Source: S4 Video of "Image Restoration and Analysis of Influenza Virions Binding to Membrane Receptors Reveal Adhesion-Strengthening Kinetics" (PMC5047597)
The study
The authors load fluorescently labelled X31 influenza virus (H3N2) into microfluidic channels whose glass floor is coated with a supported lipid bilayer, a mimic of the host cell membrane. They image single virions to compare four glycolipids (aGM1, GM1, GM3, GD1a) and to develop image restoration and binding analysis.

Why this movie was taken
It is the GD1a case, with 1 mol % GD1a in a POPC bilayer. GD1a carries two sialic acids, one terminal and one internal. There are no cells. White spots are virions whose envelope carries the lipophilic dye R18. TIRF microscopy (561 nm, 100x objective) lights only about 100 nm above the glass. Flow was stopped, at 25°C; recording began about 1 min after virus loading, so some virus may already be present. Single panel, original footage without restoration. One frame per second (100 ms exposure, laser off between images); the file covers the first 300 s of a 20 min recording. The field is about 82 x 82 µm (0.16 µm per pixel). Illumination is uneven, generally brighter in the centre, and dye loading and bleaching vary between virions.

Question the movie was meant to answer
How do virions behave at a bilayer containing GD1a: do they arrive, stay, move or leave, and how often?

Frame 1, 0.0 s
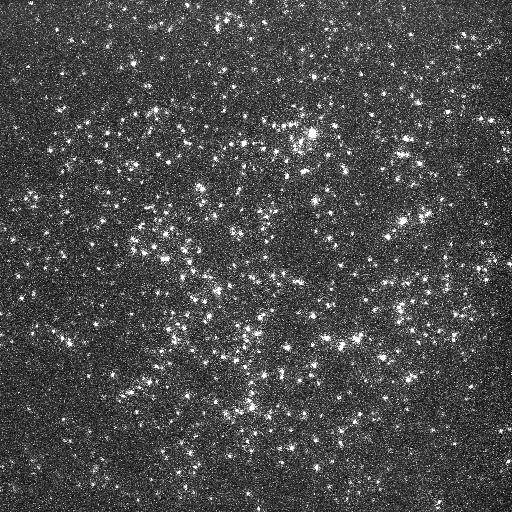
Each virion carries hundreds of hemagglutinin (HA) trimers, whose heads bind sialic acid. A single HA–sialic acid bond is weak, with millimolar affinity (PMC7371231), so a virion holds on only when it engages several receptors at once. Here those receptors are GD1a headgroups, normally free to diffuse in a fluid POPC bilayer, so they can gather beneath a virion and perhaps let it drift while attached. Neuraminidase, also on the envelope, can cut terminal sialic acids and so weaken the attachment. With no cell to take virions in, the movie isolates this contact: whether virions arrive, stay, move or leave.

The surface is already well populated. About 650 R18-labelled virions are resolved in the evanescent field, so about a minute of loading was enough for many to reach the bilayer. Sialic acid is probably what holds them: the companion recording on aGM1, which lacks it, shows only about ten spots at a time. Short chains and loose clusters catch the eye, but at this density randomly placed virions would produce similar ones, so they are not evidence of GD1a-rich areas or defects. The brightest spots may be aggregates or heavily dyed virions. One frame cannot show which virions persist, and whether they stay fixed or travel.

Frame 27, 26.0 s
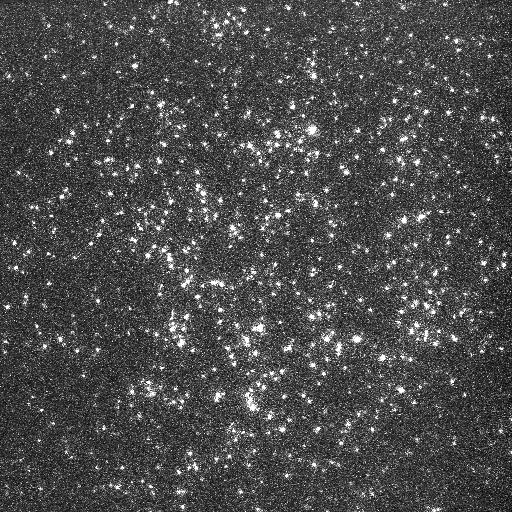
Virions are collecting on the bilayer and divide from the start into held and sliding ones. Resolved virions rise from about 650 to 700 by 26 s, and roughly 400 positions stay occupied for most of a 20 s stretch, by dim virions as well as bright ones, including the large spot in the upper centre. Holding a place is therefore common and not a property of bright aggregates alone.

The others slide. An unbound virion would leave a 100 nm layer within milliseconds, yet from one second to the next about six in ten spots lie within 0.4 µm of their former place and most of the rest within about 1.4 µm. That short lateral step fits virions carried on mobile GD1a by a few HA contacts, with exchange with the solution a minor part of each second's change. Near the right edge, one virion travels about 5 µm between 14 and 26 s.

Loose clusters keep their regions mainly because some members stay put while others pass through. The held virions may have more HA contacts, or rest on immobile bilayer or exposed glass; the movie cannot separate these.

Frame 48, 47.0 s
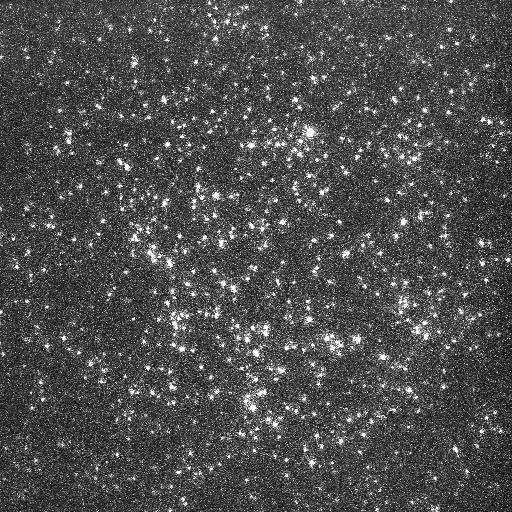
Virions keep arriving and settling: resolved virions rise from about 700 to 740, and the number holding a place for 20 s rises too. At lower right, near the edge, one appears at 35 s at an empty spot, with no neighbour within 2 µm that could have slid in, and it is still there at 47 s. That is how a landing from solution should look.

Sliding continues beside this. An upper-left virion drifts about 5 µm from 35 s to the end of the interval in short steps, staying sharp throughout, so it moves while attached. Another at lower right keeps within half a micrometre for several seconds, then moves off from about 39 s, so one virion can change from held to mobile. Losing some HA contacts would do this, though the contacts themselves are not seen.

Below and right of the centre, sliding virions crowd beside a bright pair that does not move, and a group at the lower left opens out. Such gatherings are brief encounters around held virions. The large upper-central spot shifts by less than a micrometre. Neuraminidase is not clearing the surface.

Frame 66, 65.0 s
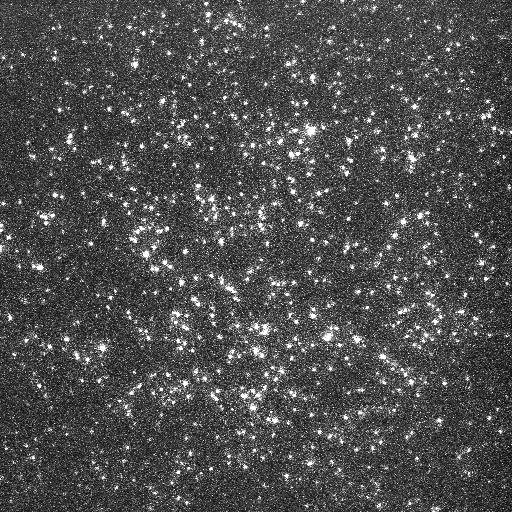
Virions still accumulate, from about 740 to 790 resolved, and individual landings and losses can now be seen. Below and right of the centre a virion appears at 51 s on an empty stretch and stays. At lower right another bright one is present from 51 to 53 s and gone in the next frame, with none within 2.5 µm. A slide that long in one second would be exceptional here, and bleaching should not erase a many-dye virion in one exposure, so it probably detached after a brief contact.

Most movement remains lateral. Left of centre, virions outline a nearly closed ring by about 62 s that loosens by 65 s; several of its members hold their places for many seconds while others pass, so it needs no membrane feature beneath it. The lower-right chain extends from a virion that has not moved since the start, and the lower-left arc contains virions that have also stayed put. At this density, virions placed at random would form short arcs and chains about as often.

The large upper-central spot stays, consistent with an anchored aggregate.

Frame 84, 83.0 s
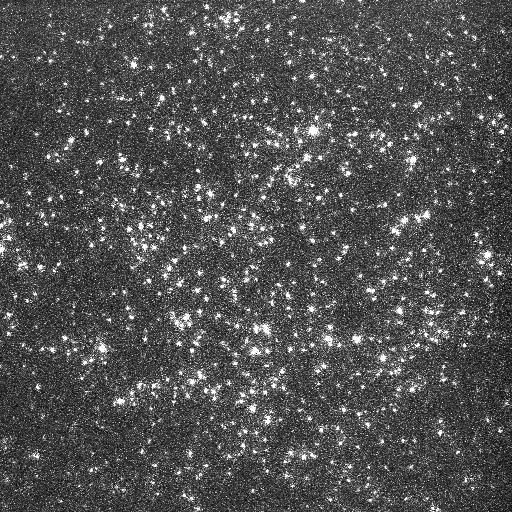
Virions stay held by the GD1a bilayer, and the groups that recur do so because some of their members never leave. Right of centre, three bright virions of the short oblique line each keep their own place throughout. In the lower-left arc, several virions hold positions they already had before 65 s, and passing ones sharpen it into a chain around 80 s. The former ring site stays crowded as sliding virions move among held ones. Individually held virions are enough to explain this recurrence, so a bilayer edge or receptor-rich patch is not needed, though what holds each virion is unknown.

The earlier rise in number pauses near 790 resolved virions. Landing has not stopped: left of the upper centre a virion appears at 77 s with no neighbour close enough to have supplied it and then remains. About 500 positions now stay occupied for most of 20 s, more than at the start, so new arrivals or sliding virions are settling. The lower-right chain disperses while its bright end virion remains, as does the large upper-central spot. Neuraminidase has not visibly released the population.

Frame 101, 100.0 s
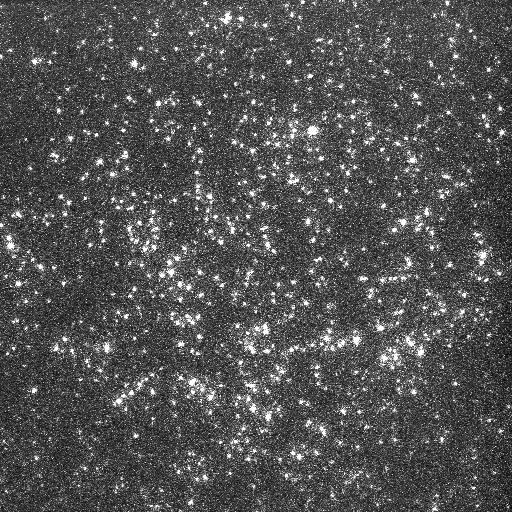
Virions that hold their place now set the visible pattern, and sliding ones gather beside them. The chain roughly 10 µm long that ends at the stationary pair right of the lower centre is made of six virions, each held at its own position through this interval; visitors between them make it look denser or looser. Around the held virion at lower right, sliding neighbours build a compact group from about 92 s to 100 s.

The nearly straight, closely spaced row right of centre has the same composition. Two of its virions had already held their places before 83 s, and others fill the gaps in the last few seconds. The older oblique line nearby also keeps three fixed members while dimmer ones come and go. Regular spacing can look ordered, but random placement at this density gives such rows often enough that no linear defect or lipid tubule is called for.

About 800 virions are resolved, barely more than at 83 s. More than 500 positions stay occupied for most of 20 s, so firm holding is common on GD1a. The bond number beneath each virion is not visible.

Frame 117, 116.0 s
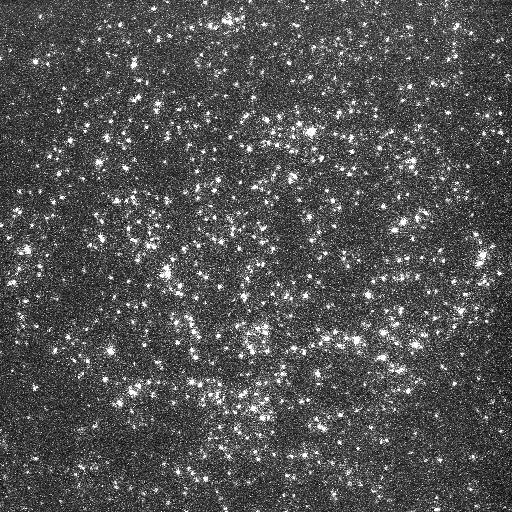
Virions remain split between holding and sliding, and the row right of centre shows how the two combine. At least two of its virions stay in place from 100 to 116 s while others arrive and leave between them, so the row seems to break and re-form on one line although its backbone does not move. The chain ending at the stationary bright virion right of the lower centre likewise keeps its six held members. The patch below the centre stays populated for the same reason: several of its virions hold their positions and mobile ones pass among them.

Sliding can be slow as well as quick. An upper-left virion has drifted about 4 µm since 89 s, staying sharp in each exposure, as expected for one carried on several diffusing GD1a.

Exchange is rare but present. At lower right, an isolated bright virion that had been followed for several seconds is gone at 114 s with none within 2.5 µm, probably a detachment. Even so, resolved virions edge up from about 800 to 815, so arrivals slightly outnumber losses and neuraminidase is not freeing the population.

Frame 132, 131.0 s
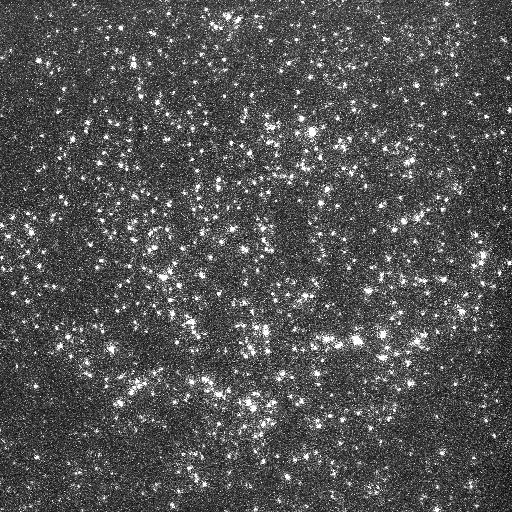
Virions continue to slide past others that stay fixed, and the long-lived chain is now clearly a set of held virions. All six members ending at the stationary bright virion right of the lower centre keep their own places; what shifts is the mobile company between them, and the far end looks thinner when that company leaves. The patch below the centre behaves alike, with several fixed virions and a changing remainder.

Right of centre, the oblique group keeps four held virions, and sliding ones continue its line for a few seconds from about 126 s, to about 12 µm. Near it, the straight row loses some members after 118 s while others remain. A lower-left clump draws out again around virions that have stayed put there since the start. Such lines are no more frequent than chance would give among this many virions, so they say little about the membrane beneath.

About 825 virions are resolved, hardly more than at 116 s, and nearly 570 positions stay occupied for most of 20 s. Near the centre, one isolated virion vanishes after 120 s without a nearby successor, so occasional loss continues.

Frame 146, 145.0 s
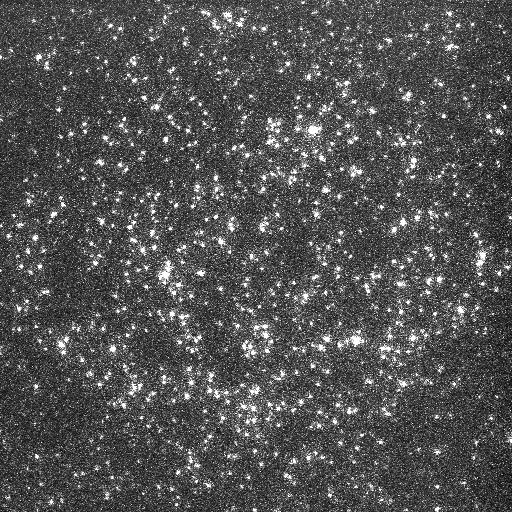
Virions stay attached, about half holding a place and the rest sliding. In the patch below the centre, five or six virions keep positions around a sparser middle, which is why it looks like a ring; sliding ones cross it without changing that outline. Left of centre, mobile virions gather from about 133 s beside a bright one that stays put, perhaps slowed by contact with it or by the same patch of bilayer.

At lower left a dim virion slides away from beside a bright neighbour that does not move, beginning about 138 s. The two share the same bilayer within a few micrometres, so the difference probably lies in each virion's contacts or in a very local snag, rather than in a large membrane region.

At lower right a virion is bright for about a second and gone by 138 s, a touch too brief for many HA contacts to form. The oblique line keeps its three bright virions while its dim extension disperses, and the chain beside the stationary bright virion keeps its held members. Total occupancy changes little, near 830 resolved virions, so these losses are mainly lateral departures.

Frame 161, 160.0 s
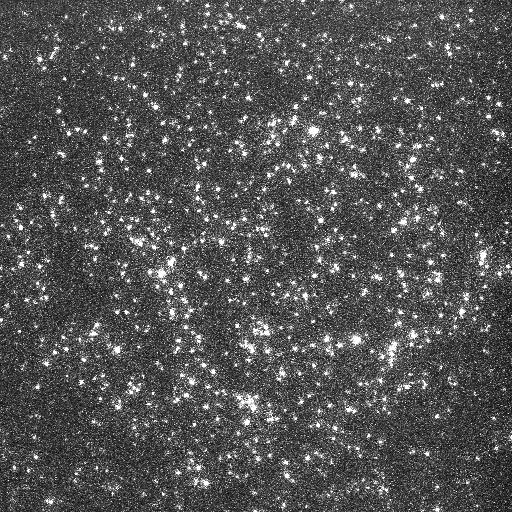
Virions are still landing as well as sliding. Three settle suddenly at sites that were empty and isolated: above the oblique line right of centre and at lower left of centre at 156 s, and toward the upper right at 159 s. Each appears within one second, has no neighbour close enough to have slid in, and then stays, so a virion can be firmly held almost at once after contact. Release from holding is seen too: in the upper left, a virion that had kept its place moves off from about 156 s and slides away.

A chain left of the lower centre runs roughly 15 µm from the elongated group by 150 to 155 s, and some of its virions hold their positions while others move along or across it. The sparse zone beside it has fewer mobile virions than its surroundings at this time, but empty areas of this size also occur when virions are scattered at random. A GD1a-poor or defective patch is therefore possible but not shown.

About 830 virions are resolved, as at 145 s, so arrivals and losses roughly balance and mass release is absent.

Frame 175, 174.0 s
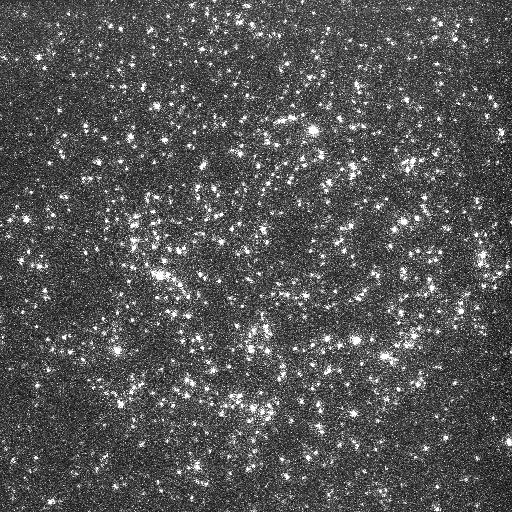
Virions remain attached, with held and sliding ones side by side, and the held ones account for what recurs. The short oblique line right of centre keeps the same three bright virions throughout; it seems to come and go at 165, 169 and 174 s only because dimmer ones pass beside it. The cluster below the small patch spreads around a bright virion that has not moved since the start.

An arc roughly 20 µm long appears below the large upper-central spot by 165 s and partly breaks up. It surrounds a sparse area, but several virions hold places inside that area, and mobile ones are about as dense there as in the surroundings. Virions are therefore not excluded from it, and the arc is within what chance spacing gives.

A very bright particle that had sat at the right edge moves into the field around 172 s, so even a probable aggregate can slide on GD1a. Resolved virions stay near 830, and close to 590 positions remain occupied for most of 20 s. Visible rearrangement far outweighs any net release, and any neuraminidase action remains hidden.

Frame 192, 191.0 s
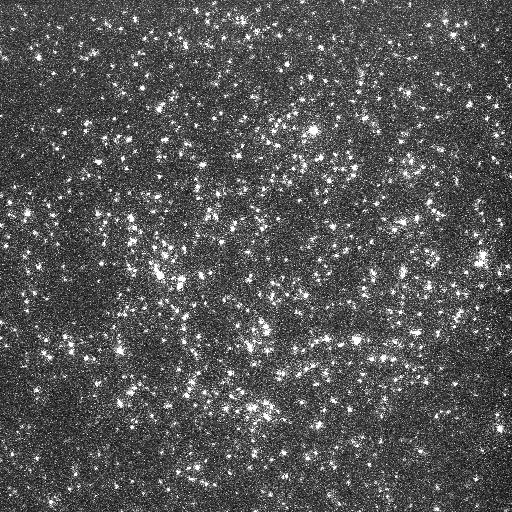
Virions slide over a wide range of speeds, and the brightest moving one shows that size alone does not anchor a particle. Near the right edge, the bright particle that recently moved into view drifts about 2.5 µm in 15 s, sharp in every exposure, so it travels while attached to receptors that diffuse with it. Toward the upper right, a virion that had kept within a third of a micrometre for several seconds starts to move at about 187 s, another change from held to mobile.

Virions line up again left of the lower centre by 185 to 188 s, about 14 µm, with several held and others passing through. The chain ending at the stationary bright virion right of the lower centre keeps its held members, and a looser row gathers just below by 188 to 191 s. These lines are within chance at this density and do not mark a membrane border by themselves.

About 850 virions are resolved, slightly more than at 174 s, and half of them have held a place for many seconds. A bright spot at lower right opens into separate virions, a temporary gathering.

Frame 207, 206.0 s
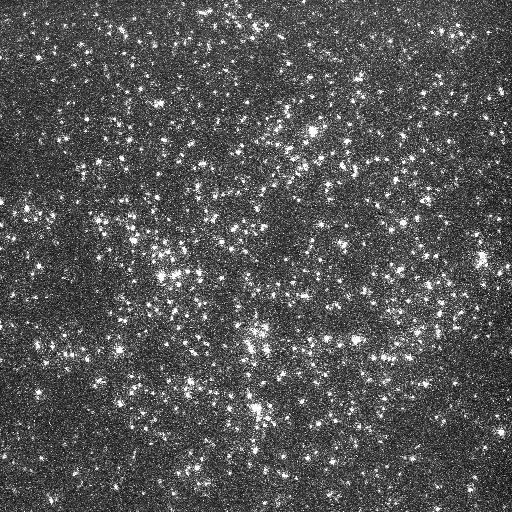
Virions remain attached and sliding among others that keep their places, and the repeated shapes again belong to held ones. In the small patch, virions held at its corners give the open ring at 194 s and the arch at 198 to 201 s as mobile ones fill different gaps. The chain ending at the stationary bright virion still consists of its six fixed members; the strip above it is sparse, but mobile virions enter it and one has rested there for long spells, so it is not a forbidden zone.

Beyond the stationary virion, others dwindle to one or two bright spots by 194 to 196 s, bunch by 201 s and spread by 206 s around a virion that has not moved since the start. The band below the patch likewise condenses around a held bright virion by 196 s. Perhaps mobile virions touch held ones and pause, but brief crowding by chance would look similar.

The bright particle near the right edge slows, shifting little more than a micrometre in 15 s. About 850 virions are resolved, no fewer than before, so neuraminidase is not visibly freeing them.

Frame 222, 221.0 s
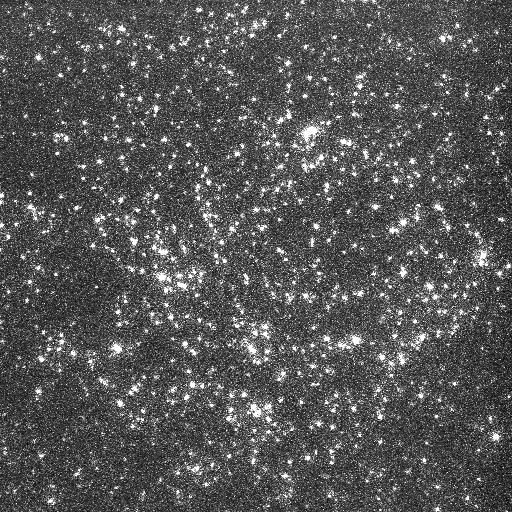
Virions join others that are already held, most clearly at the large upper-central spot. From 211 s a second bright spot lies against it and remains, so the compact spot becomes a broad, elongated one. A sliding virion or small aggregate was probably stopped by contact with it or by the same immobile bilayer; whether the two touch lies below the optical resolution.

Another virion appears left of the centre at 209 s at an empty site, with no close neighbour to have moved in, and stays, so landing from solution continues. The chain ending at the stationary bright virion keeps its held members. A shallow row above the strip from about 216 s, and an arc beyond the virion that reaches about 17 µm by 221 s, are made mostly of mobile virions and are no more than chance alignment would give.

In the sparse area below the large spot several virions hold places, so that area is not closed to them. Resolved virions stay near 850 and about 630 positions are occupied for most of 20 s, more than half of what is visible.

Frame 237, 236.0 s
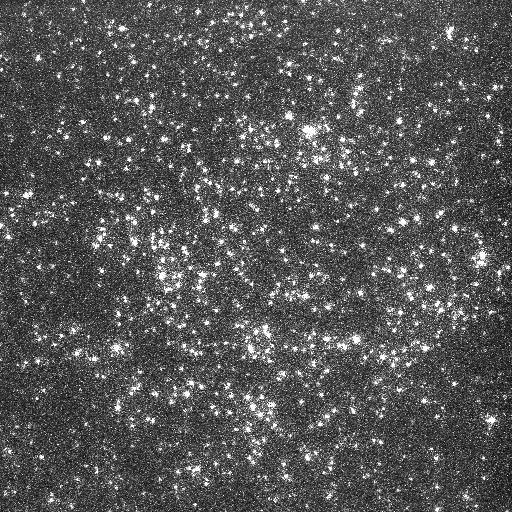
Virions stay attached while sliding, and here a moving particle meets a slow one and stops. The very bright particle near the right edge drifts about 2.7 µm in 15 s through sparse surroundings, so its identity is secure. At about 228 to 231 s it reaches a dimmer virion already lodged there, and by 234 s the two form one compact spot that hardly shifts. An unbound particle would have left the evanescent field almost at once, so it was probably carried on GD1a that stay mobile in the bilayer. It may have been caught by the virion it met, by a shared local defect, or by more HA contacts; the frames do not tell these apart. Brightness alone does not mark an anchored particle.

The chain ending at the stationary bright virion keeps its held members, while the looser row above the strip contracts by 226 s. Held virions again outline the patch nearby at 234 to 236 s, and the group left of centre opens around a bright virion that stays. Total occupancy shows no clear change.

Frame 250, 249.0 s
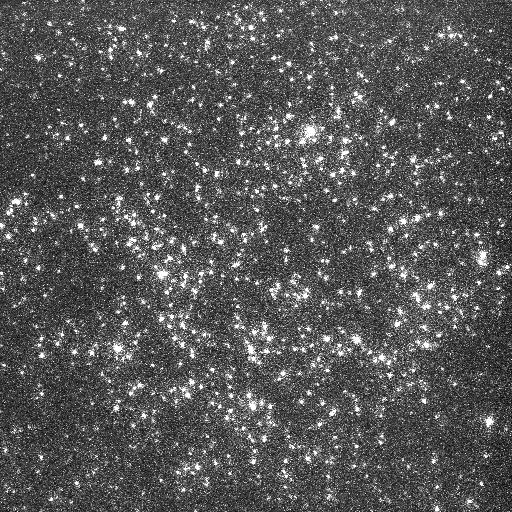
Two populations share the GD1a bilayer: virions that slide within seconds and virions that barely move, the latter now about half of those resolved. Right of centre, four members of the short oblique line keep their places from 236 to 249 s while dimmer neighbours change. Three of them have done so for about three minutes and the fourth only since shortly before 236 s, so the held population gains members one by one. They may have engaged more GD1a or be caught on immobile bilayer; contact with exposed glass is also possible.

One such virion stays within the sparse area below the large upper-central spot, so that area does bind virus. At lower right, the bright particle that met a slower virion now moves less than 0.5 µm as one compact spot, and it has not separated again.

Sliding goes on around them. Toward the upper right, one virion crosses more than 3 µm from 240 to 246 s. The clump above the strip persists as its members rearrange, and the patch keeps its fixed virions although its ring is less obvious. Total occupancy shows no clear change.

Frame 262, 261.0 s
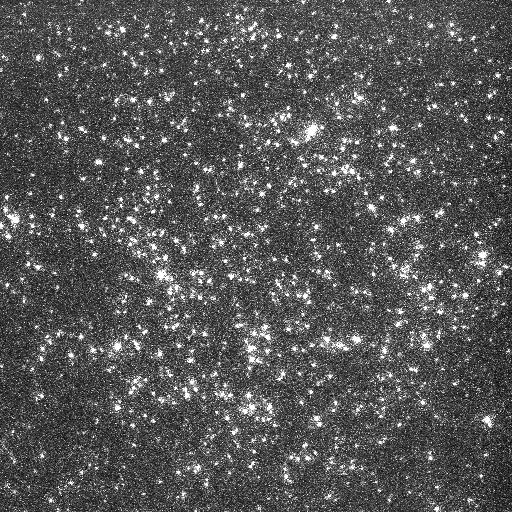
Virions keep the split between sliding and nearly immobile, and the immobile ones are the steadiest feature of this GD1a bilayer. The four members of the short oblique line right of centre hold their places through 261 s, three of them for well over three minutes, and so does the lone virion in the sparse area below the large upper-central spot. The merged bright particle at lower right again moves less than 0.5 µm, so its capture lasts.

Around them, sliding virions regroup within seconds. Beside the stationary bright virion, mobile ones crowd between held neighbours by 261 s and make a dense row about 6 µm long. The group beyond it disperses after about 257 s, leaving the virions there that do not move. The line left of the small patch is clear at 251 s and scattered by 253 s. The lower-left arc looks sharp again by 261 s around members that have stayed there since early in the recording.

About 860 virions are resolved, as at 249 s. Many weak HA bonds acting together would explain such long holds, and no mass release by neuraminidase is seen.

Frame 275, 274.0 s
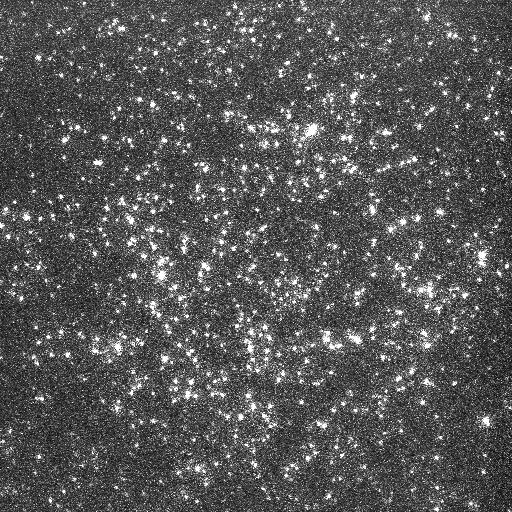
Sliding virions keep changing partners while held ones keep their places, so attachment to GD1a still spans strong and weak mobility. The four members of the short oblique line, the lone virion in the sparse area below the large upper-central spot and the merged bright particle at lower right all stay within about half a micrometre.

In the small patch, several virions sit at fixed positions on its two sides, so it shows a line at 263 and 272 s and a sparser middle at 274 s according to where the mobile ones happen to be. Beside the stationary bright virion, the crowd separates into two groups by 274 s, each around a held virion, and the left-edge cluster opens too; these were gatherings rather than fused aggregates.

Right of centre, a straight row about 6 µm long, leading to a bright held virion, is clear only at 274 s and could be chance. About 855 virions are resolved, as before, and roughly 640 positions stay occupied for most of 20 s. Balanced arrivals and losses would look the same, so the steady total does not rule out slow exchange, but neuraminidase is not visibly clearing the surface.

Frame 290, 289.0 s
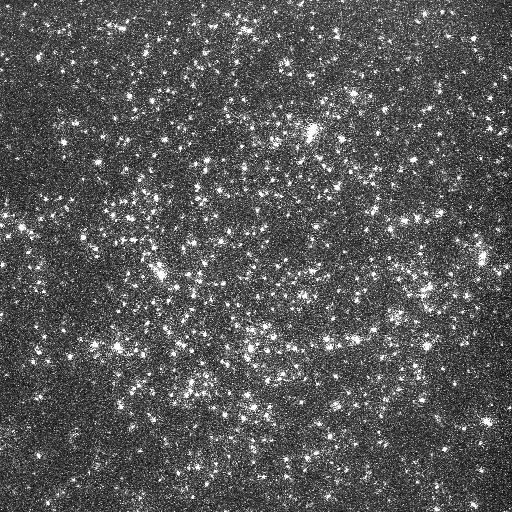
The virions remain attached to the GD1a bilayer in two mobility states, with sliding ones reorganising around those that hardly move. The four members of the short oblique line and the lone virion below the large upper-central spot keep their places, and the merged bright particle at lower right shifts by only about 0.5 µm. Such long holds probably reflect many HA–GD1a contacts or capture at immobile bilayer.

Beside the stationary bright virion, the row about 10 µm long looks complete again by 286 to 289 s because its six held members, there for minutes, are no longer hidden by mobile company. In the small patch, sliding virions crowd among the fixed ones by 286 s and then loosen, with a shallow arc below at 289 s.

The straight row right of centre scatters after 274 s, shows again briefly at about 280 s beside the same bright held virion, and is gone by 289 s. Passing virions near a fixed one can produce this without a track in the membrane. About 870 virions are resolved, slightly more than at 274 s, so net release is still not evident.

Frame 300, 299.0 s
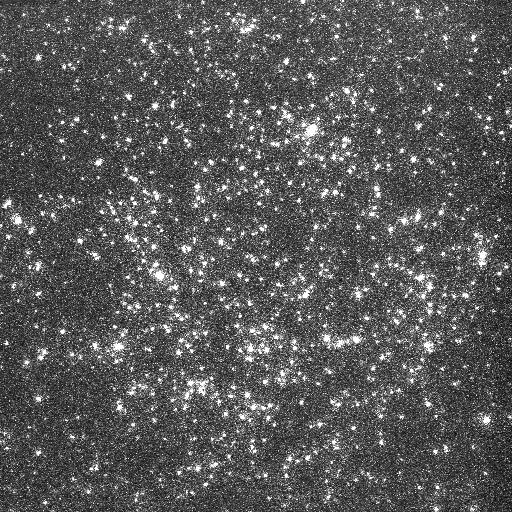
Virions end the recording still attached to the GD1a bilayer, more numerous and more often held than at the start. Resolved virions have risen from about 650 to 865, a third more, with over half of that gain in the first minute. Positions occupied for most of 20 s have risen from about 400 to 640, while the number of mobile virions has hardly grown, so nearly all the gain is in the held population. Arrivals probably replace sliding virions as those gain HA contacts or meet defects; direct landing into a firm hold adds to it.

The four members of the short oblique line, the chain beside the stationary bright virion and the lone virion below the large upper-central spot keep their places to the end, and the merged bright particle at lower right again hardly moves. Among them, sliding virions still regroup: they crowd into a shorter row beside the stationary virion, and the elongated group left of centre tightens around its bright held member.

In other work, influenza bound through many HA contacts leaves only after neuraminidase has removed enough receptor (PMC6107293), which would fit the absence of net release here.

